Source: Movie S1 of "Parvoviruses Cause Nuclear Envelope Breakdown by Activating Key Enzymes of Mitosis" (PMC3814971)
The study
The authors examine how parvoviruses, mainly H1, interact with the nuclear envelope, using infected cells, permeabilized cells, frog oocytes and microinjected living cells. In the microinjection part, fluorescent marker molecules of different sizes are injected into the cytoplasm of living U2OS cells (a human cell line), alone or with virus or calcium, and followed by confocal time-lapse.

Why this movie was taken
It is the negative control, with markers injected in buffer, without virus or added calcium. Yellow (left) is a 40 kDa dextran labelled with FITC; violet (right) is an unrelated antibody of about 150 kDa labelled with Alexa 647. The two panels appear to show the same field in the two channels. The injection mix also contained a 10 kDa Texas Red dextran, not shown here. Frames are 15 s apart; the printed clock runs from 0 to 330 s. The caption says the movie is bleach corrected. No scale bar is given.

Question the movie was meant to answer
Where in the cell are the two markers after injection into the cytoplasm, and does their distribution change over time?

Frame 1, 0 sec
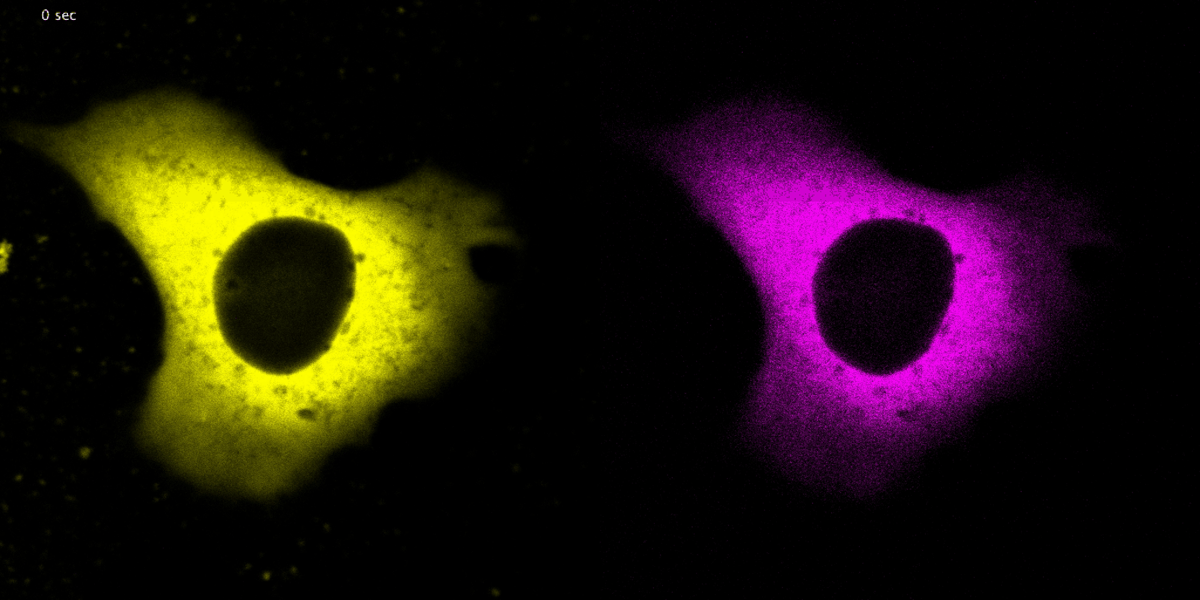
A living U2OS cell keeps its genome behind a nuclear envelope, a double membrane crossed by nuclear pore complexes. In other work, these pores let ions and small molecules diffuse through freely, slow proteins increasingly from about 30 to 60 kDa, and block larger cargo unless transport receptors carry it. The injected markers test that barrier: the 40 kDa dextran lies near the passive limit, although a flexible dextran does not behave exactly like a folded protein, while the 150 kDa antibody should stay out unless the envelope is breached. With only buffer injected, the movie asks whether the injection itself opens the barrier.

At time zero the barrier is holding. Both markers have already spread through the cytoplasm into the cell's extensions and stop sharply at the smooth nuclear border. The nucleus is nearly empty of antibody; its slight dextran signal could mean limited entry through pores or out-of-focus light from cytoplasm above and below. Small dark spots in the cytoplasm are probably vesicles or other organelles whose membranes also exclude the markers. Both signals are strongest around the nucleus and fade outward, probably because the cell is thicker there, so brightness need not mean that the markers bind near the envelope.

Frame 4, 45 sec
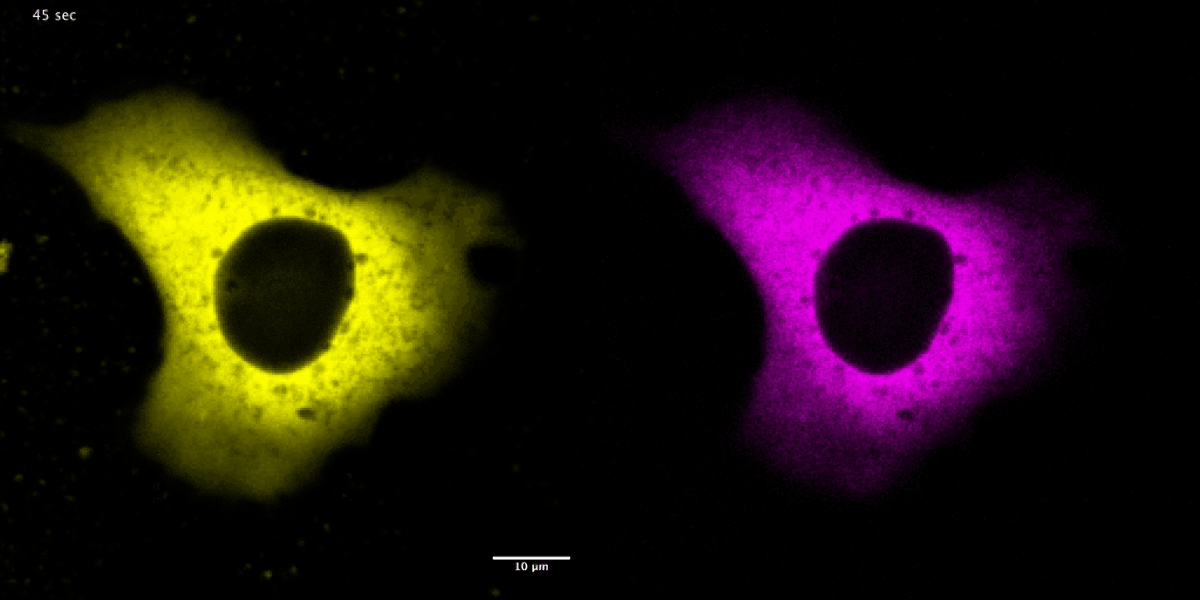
The nuclear envelope keeps both markers in the cytoplasm over these 45 seconds: the nuclear border stays sharp, and neither the antibody nor the dextran visibly gains inside. By the scale bar now shown, the nucleus is roughly 17 by 20 µm. Freely diffusing molecules of these sizes would probably cross that distance within seconds to tens of seconds, so a large breach should already show as nuclear filling. A very small leak, or slow dextran passage through pores, could still go unnoticed. Bleach correction hides slow loss of total signal, but should largely preserve the contrast between nucleus and cytoplasm.

One marker-excluding body against the nucleus is enlarging in both channels, from about 1.0 to 1.35 µm across. It is probably a membrane-bound organelle taking up fluid or membrane, although an organelle moving into the focal plane would also look wider.

The faint nuclear dextran signal contains a persistent darker spot near one side. This could be a nuclear body that excludes dextran, or an organelle above or below shadowing out-of-focus light. The cell keeps its overall shape, with no sign of gross injection damage.

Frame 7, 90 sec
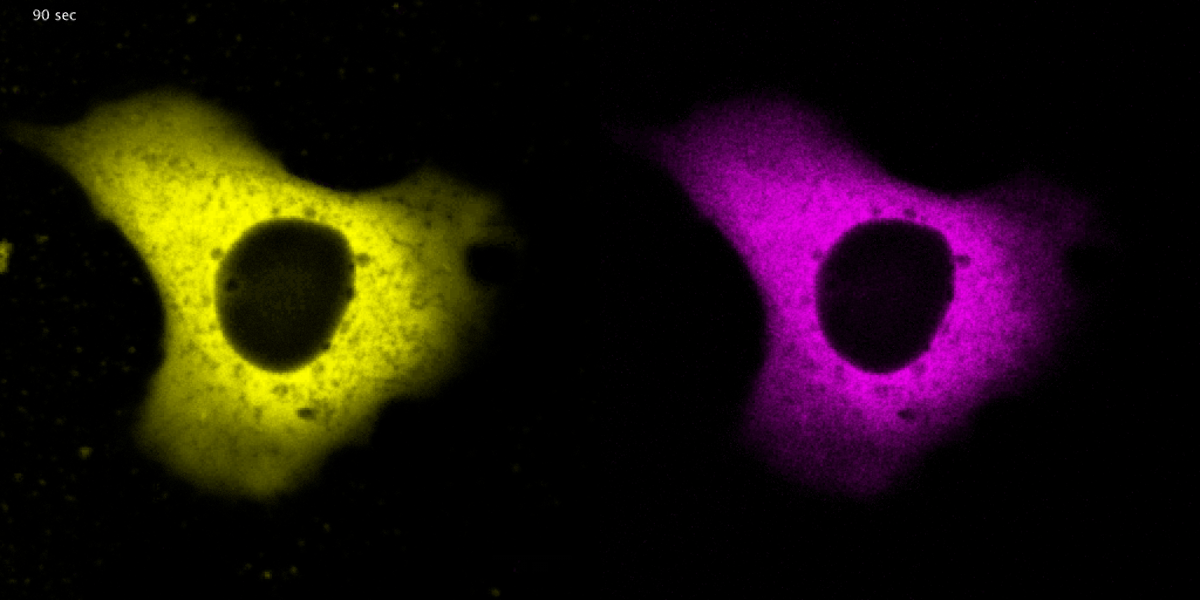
The nuclear barrier still holds at 90 seconds, with both markers stopping at the same smooth nuclear border. The faint nuclear signal is up by about 7 to 8% since 45 seconds for the dextran and for the antibody alike. An equal rise in both, without filling, suggests a shared source such as scattered light or uneven bleach correction more than dextran slipping through pores.

The nuclear dextran is about 8% of the signal around the nucleus and the antibody about 7%. Both are brightest in the same central part of the nucleus, which also points mainly to light from cytoplasm above or below. The darker spot near the nuclear border is surrounded by a paler halo in both channels. It is therefore probably an organelle in overlapping or indented cytoplasm, rather than a nuclear body surrounded by dextran.

Several larger marker-excluding bodies beside the nucleus stay nearly in place in both channels, supporting real organelles. The most obvious one keeps enlarging, to about 1.6 µm, so it is probably swelling or fusing with other vesicles. The finer dark texture and the cell outline are largely unchanged.

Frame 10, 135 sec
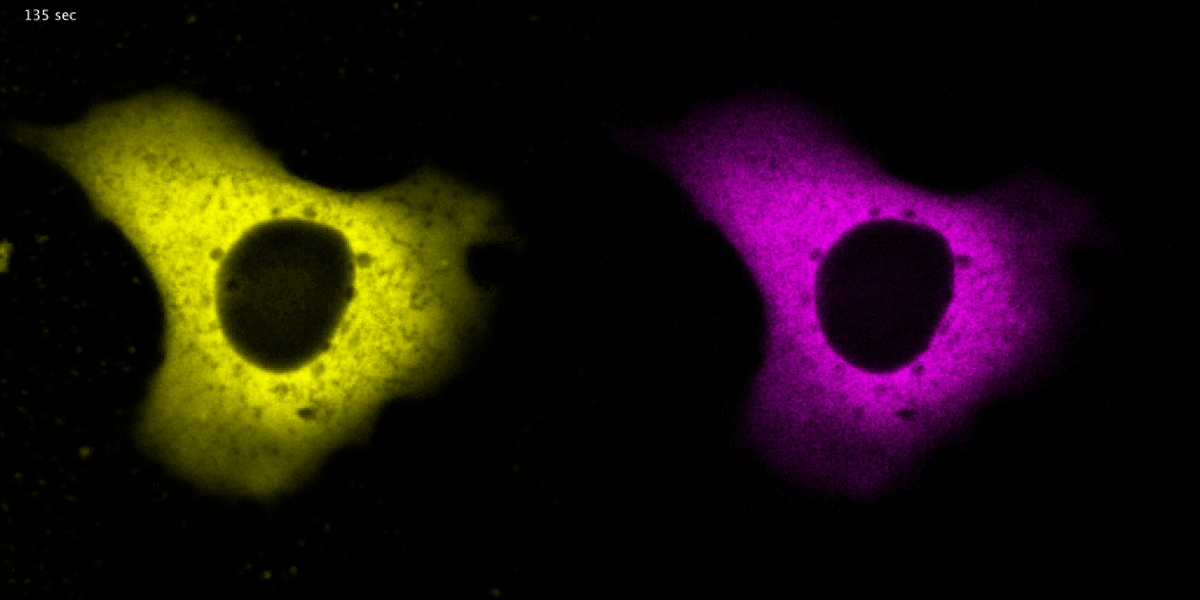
The nuclear envelope still separates the cytoplasm from the nucleus at 135 seconds, and neither marker fills the other compartment. The antibody's trace inside is unchanged since 90 seconds, while the dextran's rises by about 6% as the cytoplasm around the nucleus loses about as much. A little dextran could be passing through intact pores; in permeabilized HeLa cells, FITC-dextran of this size enters slowly and levels off far below the outside concentration [PMC11020410]. Uneven bleach correction or scattered light could do the same. No bright front spreads inward from any point on the border, as a local tear would probably produce, so the barrier has stayed closed to bulk flow for more than two minutes.

The marker-excluding body against the nucleus has grown from about 1.6 to nearly 2 µm across in both channels. It grows without the rest of the cell changing focus much, which favours a swelling or fusing vesicle over one merely drifting into view. Its identity is unknown without an organelle label.

The dark spot inside the nuclear outline stays as distinct as before.

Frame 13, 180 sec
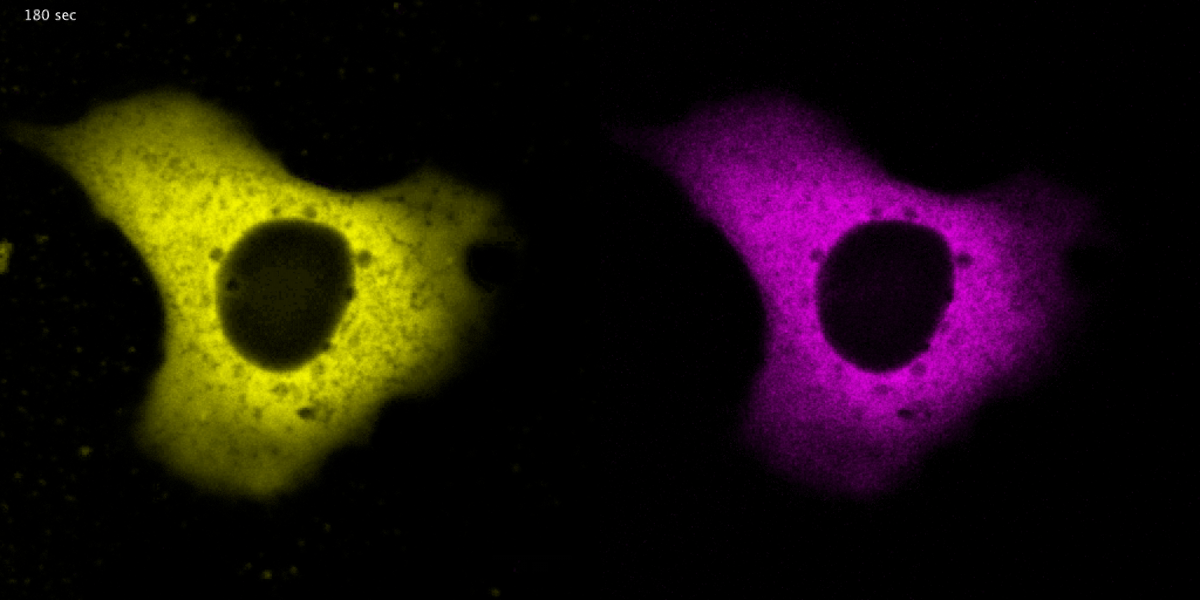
The nuclear envelope keeps its barrier at three minutes: both markers still stop at the same smooth border, and the antibody remains out of the nucleus. The faint dextran signal inside has gained about 9% since 135 seconds and the antibody's about 3%, while both lose some 5 to 6% in the cytoplasm around the nucleus. The gain is spread through the nucleus rather than starting at one place, so it resembles slow passage through many pores, or a change in scattered light or correction, more than a hole. Because both markers are spread throughout the cytoplasm, a large hole anywhere along the envelope should have had antibody beside it to let in. Its continued exclusion argues against a delayed breach as well as an immediate one.

The cytoplasm remains active on a small scale. The rounded marker-excluding body beside the nucleus is now about 2 µm across and still grows slowly. A second dark spot shows in the antibody channel beside the body some distance below the nucleus. The dextran channel already had a faint dark patch there and barely changes, so the spot may be noise over a standing structure rather than an organelle arriving.

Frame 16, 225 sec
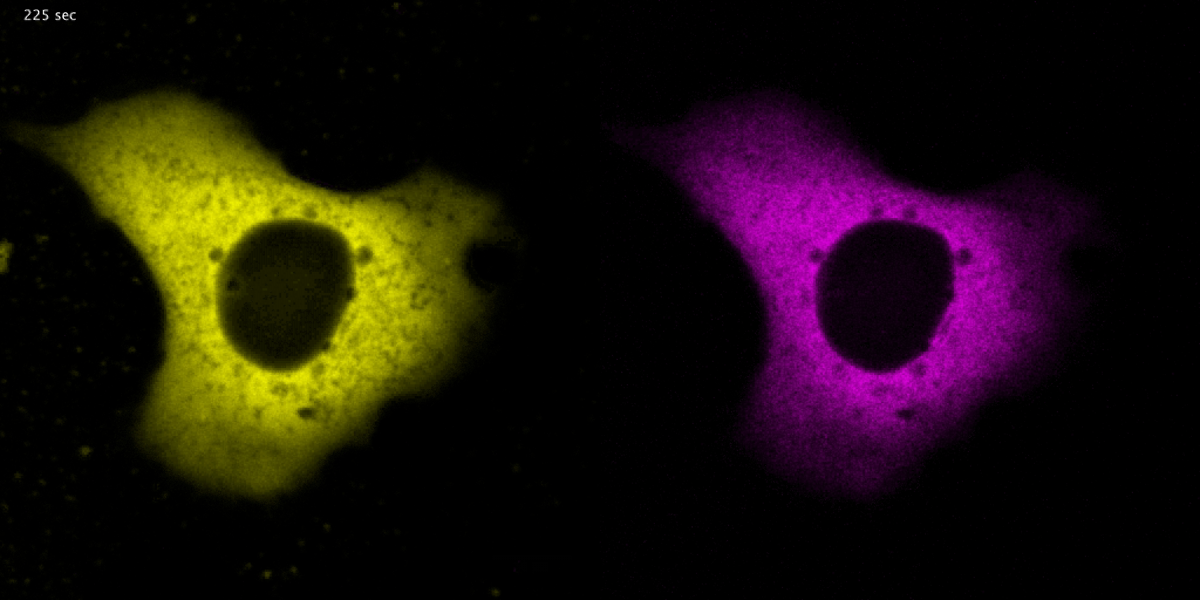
The nuclear envelope keeps both markers in the cytoplasm through 225 seconds. The antibody does not build up in the nucleus. The dextran's faint nuclear signal edges up about 5% more and is now some 30% above its level at 45 seconds, yet it is still only about 12% of the signal around the nucleus. That is a small change beside the filling a breach would cause. It fits limited dextran passage through intact pores, though scattered light and imperfect bleach correction remain possible. The border stays smooth, so the nucleus is not obviously swelling or collapsing, as it might if injection had badly upset the cell's osmotic balance.

The second dark spot seen in the antibody channel at 180 seconds is gone by 225 seconds, while the dextran channel keeps the same faint patch, so no organelle clearly came or went. The large rounded body beside the nucleus has slid roughly half a micrometre along the border and is now over 2 µm across, so it is a mobile, still enlarging compartment that excludes both markers.

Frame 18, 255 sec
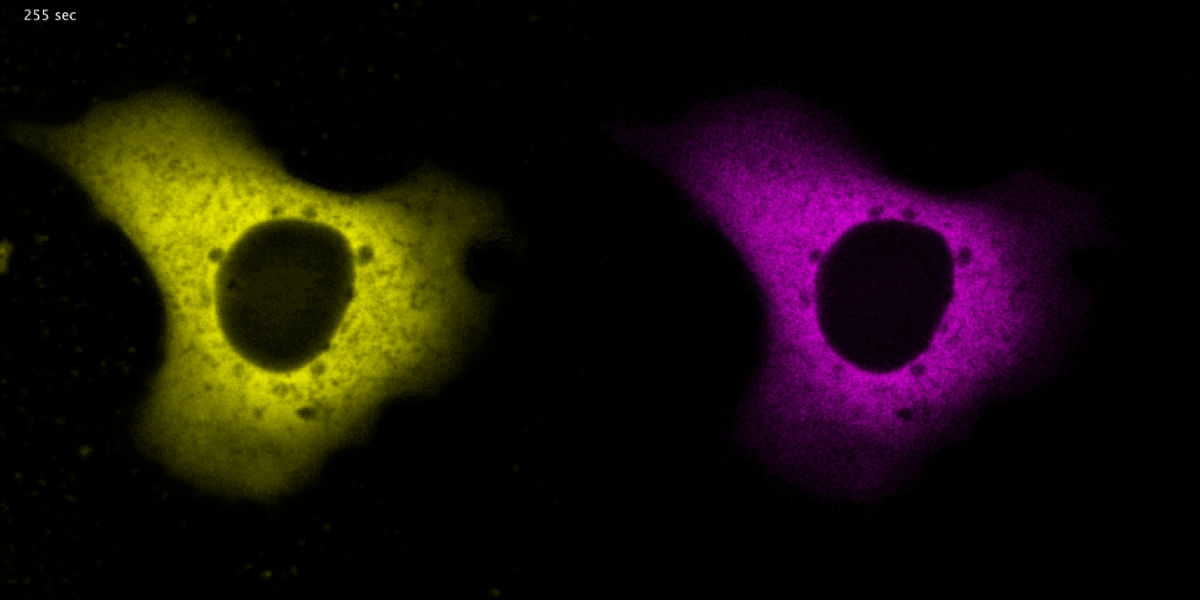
The nuclear envelope continues to confine both markers at 255 seconds: the antibody is still absent from the nucleus, the dextran's faint nuclear signal has stopped rising, and the border is as smooth as before.

What changes is the outer cytoplasm. Both markers dim in the thin extensions and the lower lobe, beginning by 240 seconds and most clearly by 255 seconds, when the outer cytoplasm loses about 12% in one 15-second step. The cytoplasm around the nucleus loses only 3 to 5%, and the cell's outline holds. The nucleus does not gain what the periphery loses, so this is not entry. A rapid shift of both molecules away from the periphery is unlikely without retraction, so the optical section probably moved slightly, perhaps upward, and now catches less of the flat edge. Local thinning of the cell is possible but less likely.

The marker-excluding body beside the nucleus keeps enlarging smoothly, with no jump as the periphery dims, so a focus shift alone does not explain its growth. The spot inside the nuclear outline stays dark while its halo dims along with the periphery in both channels, which supports a cytoplasmic source for that halo.

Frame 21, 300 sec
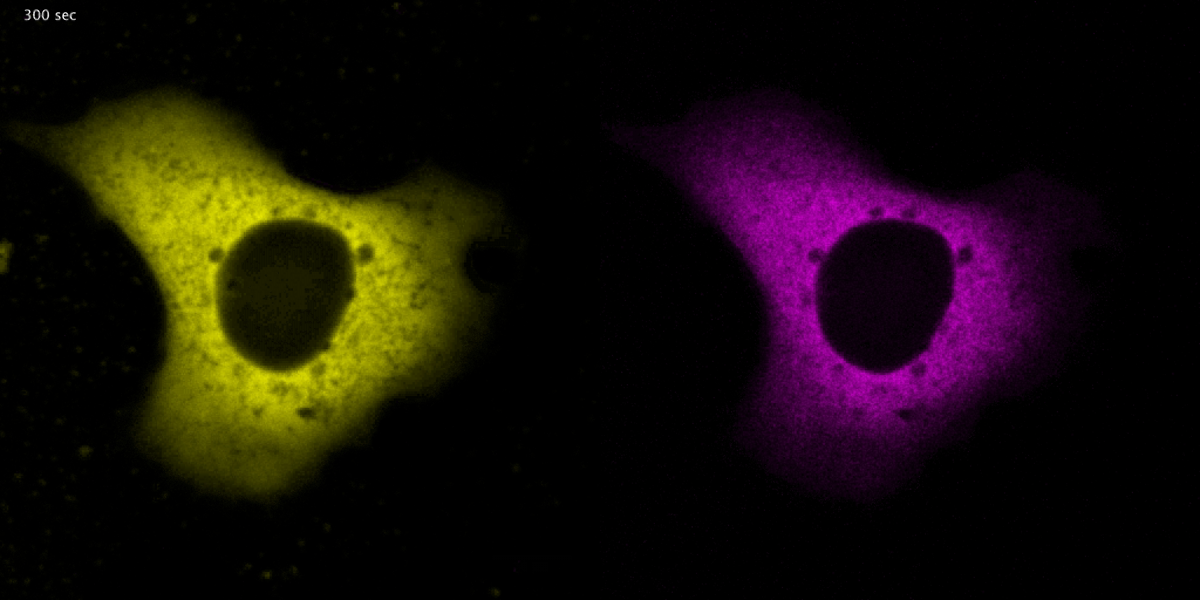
The nuclear envelope still holds both markers in the cytoplasm at five minutes. The nuclear interior stays nearly empty of antibody, the dextran's faint signal there is level since 255 seconds, and neither marker crosses the smooth border as a local front. Buffer injection has therefore caused no visible breach in this cell. If a little dextran did pass through intact pores earlier, it has not kept building up in absolute signal; the nucleus gains only relative to a cytoplasm that goes on losing signal.

The outer cytoplasm shows little further loss of dextran after the dimming seen at 255 seconds, and the lower lobe is steady, while the cell outline stays fixed. The antibody continues to drift down by some 5 to 7% in the outer and perinuclear cytoplasm alike, as incomplete bleach correction would produce. A small focus shift still explains the earlier dimming better than progressive thinning.

The larger marker-excluding bodies keep their positions against the nucleus, and the largest is now roughly 2.1 to 2.4 µm across. The finer cytoplasmic texture mostly keeps its pattern, so most small excluding structures are held in place rather than mixing freely. The spot inside the nuclear outline remains visible.

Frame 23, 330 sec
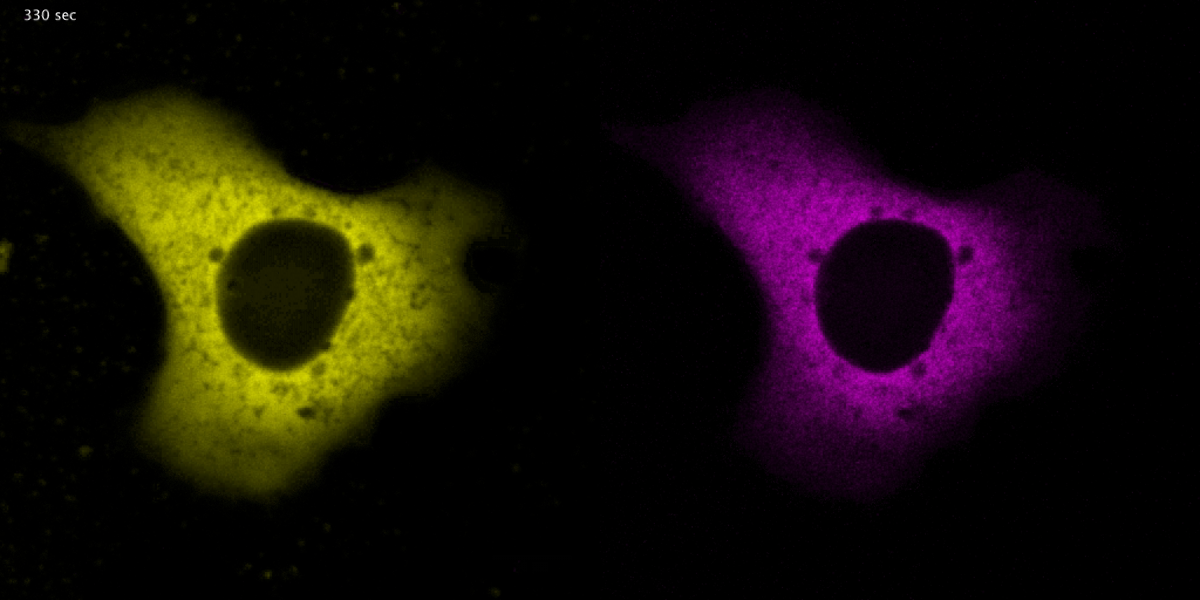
The nuclear envelope ends the movie as a closed barrier to bulk entry of both markers. At 330 seconds the antibody still stops at the smooth border and the dextran's faint nuclear signal is level since 300 seconds, at about 14% of the signal around the nucleus. Both markers dim a little more in the cytoplasm without gaining in the nucleus, so this is probably loss of signal rather than movement between compartments.

The dextran's strong restriction fits its shape: a 40 kDa FITC-dextran has a Stokes radius near 4.5 nm [PMC11020410], well above a compact 40 kDa protein and close to an antibody's roughly 5 nm. That study still measured slow entry into nuclei of permeabilized cells, so a small nuclear dextran signal would not require damage.

The largest marker-excluding body beside the nucleus ends at about 2 to 2.5 µm, at least twice its starting width. A smaller body on the opposite side of the nucleus has also enlarged. These are probably swelling or fusing vesicles whose membranes stay sealed against both markers.

In this cell, injecting buffer causes no visible breach within 330 seconds, giving a baseline for virus or calcium. Whether smaller molecules pass the pores cannot be judged here, because the 10 kDa dextran is not shown.

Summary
The nuclear envelope divides this living U2OS cell into two compartments. In other work, its pores pass small molecules freely but strongly slow or block large ones that lack transport signals. By 0 seconds, the injected 40 kDa dextran and 150 kDa antibody had already spread through the cytoplasm and stopped at a smooth nuclear border. That arrangement held at 90, 180, 255 and 330 seconds, and neither marker entered as a local front. The faint nuclear dextran signal did rise by about 30%, mostly between 60 and 225 seconds, then levelled off; the antibody's trace rose less. The cell and nucleus kept their outlines, with no gross injection damage.

The clearest change was in the cytoplasm. A marker-excluding body against the nucleus enlarged steadily from about 1 to 2–2.5 µm across, and one on the opposite side also grew, while the finer texture mostly kept its pattern. Peripheral dimming near 255 seconds probably reflects a focus shift. Perinuclear signal falls by about a third in both channels by 330 seconds, so bleach correction is incomplete.

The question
Both markers are in the cytoplasm, and neither fills the nucleus over 330 seconds. The ratio of nuclear to perinuclear signal goes from 7 to 14% for dextran and from about 6 to 10% for antibody, largely because the cytoplasm dims. In the paper's virus-injected cell, both ratios start at or below 5% and reach about 100% by 300 seconds, and the calcium movie also shows filling, so a breach of that kind would be obvious here. The movie answers clearly that buffer injection opens no large route into this nucleus. It does not exclude slow dextran passage through intact pores: in permeabilized HeLa cells, 40 kDa FITC-dextran enters slowly and levels off far below the outside concentration [PMC11020410]. One cell cannot show how reproducible this is, and the unseen 10 kDa dextran leaves small-molecule passage untested.

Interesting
The perinuclear body grows smoothly in both channels, without a jump at the 255-second focus shift, so real enlargement is likely (moderate to high confidence). It could be a swelling endosome, macropinosome or other vacuole, or a product of fusion, perhaps responding to injection or illumination. A similar dark body appears beside the nucleus in the virus-injected cell, so this is not clearly a virus effect. Z-stacks with endosome and lysosome dyes and a fluid-phase tracer, comparing injected with uninjected cells, would test this.

Small marker-free bumps persist along the nuclear border in both channels. They are probably organelles pressed against the envelope, but small nuclear protrusions are possible. Confidence is moderate that they are real and low on identity. Lamin, inner nuclear membrane and DNA labels would distinguish them.

The nuclear dextran rise is real in the displayed signal and is not matched by equally dim outer cytoplasm, so a simple rescaling does not explain it. Yet both markers share the same central nuclear pattern, both ratios rise, and no nucleolar shadows are clear, so much of the nuclear signal is probably out-of-focus light. Confidence in entry is low to moderate. Raw z-stacks, measured for longer, would test it.

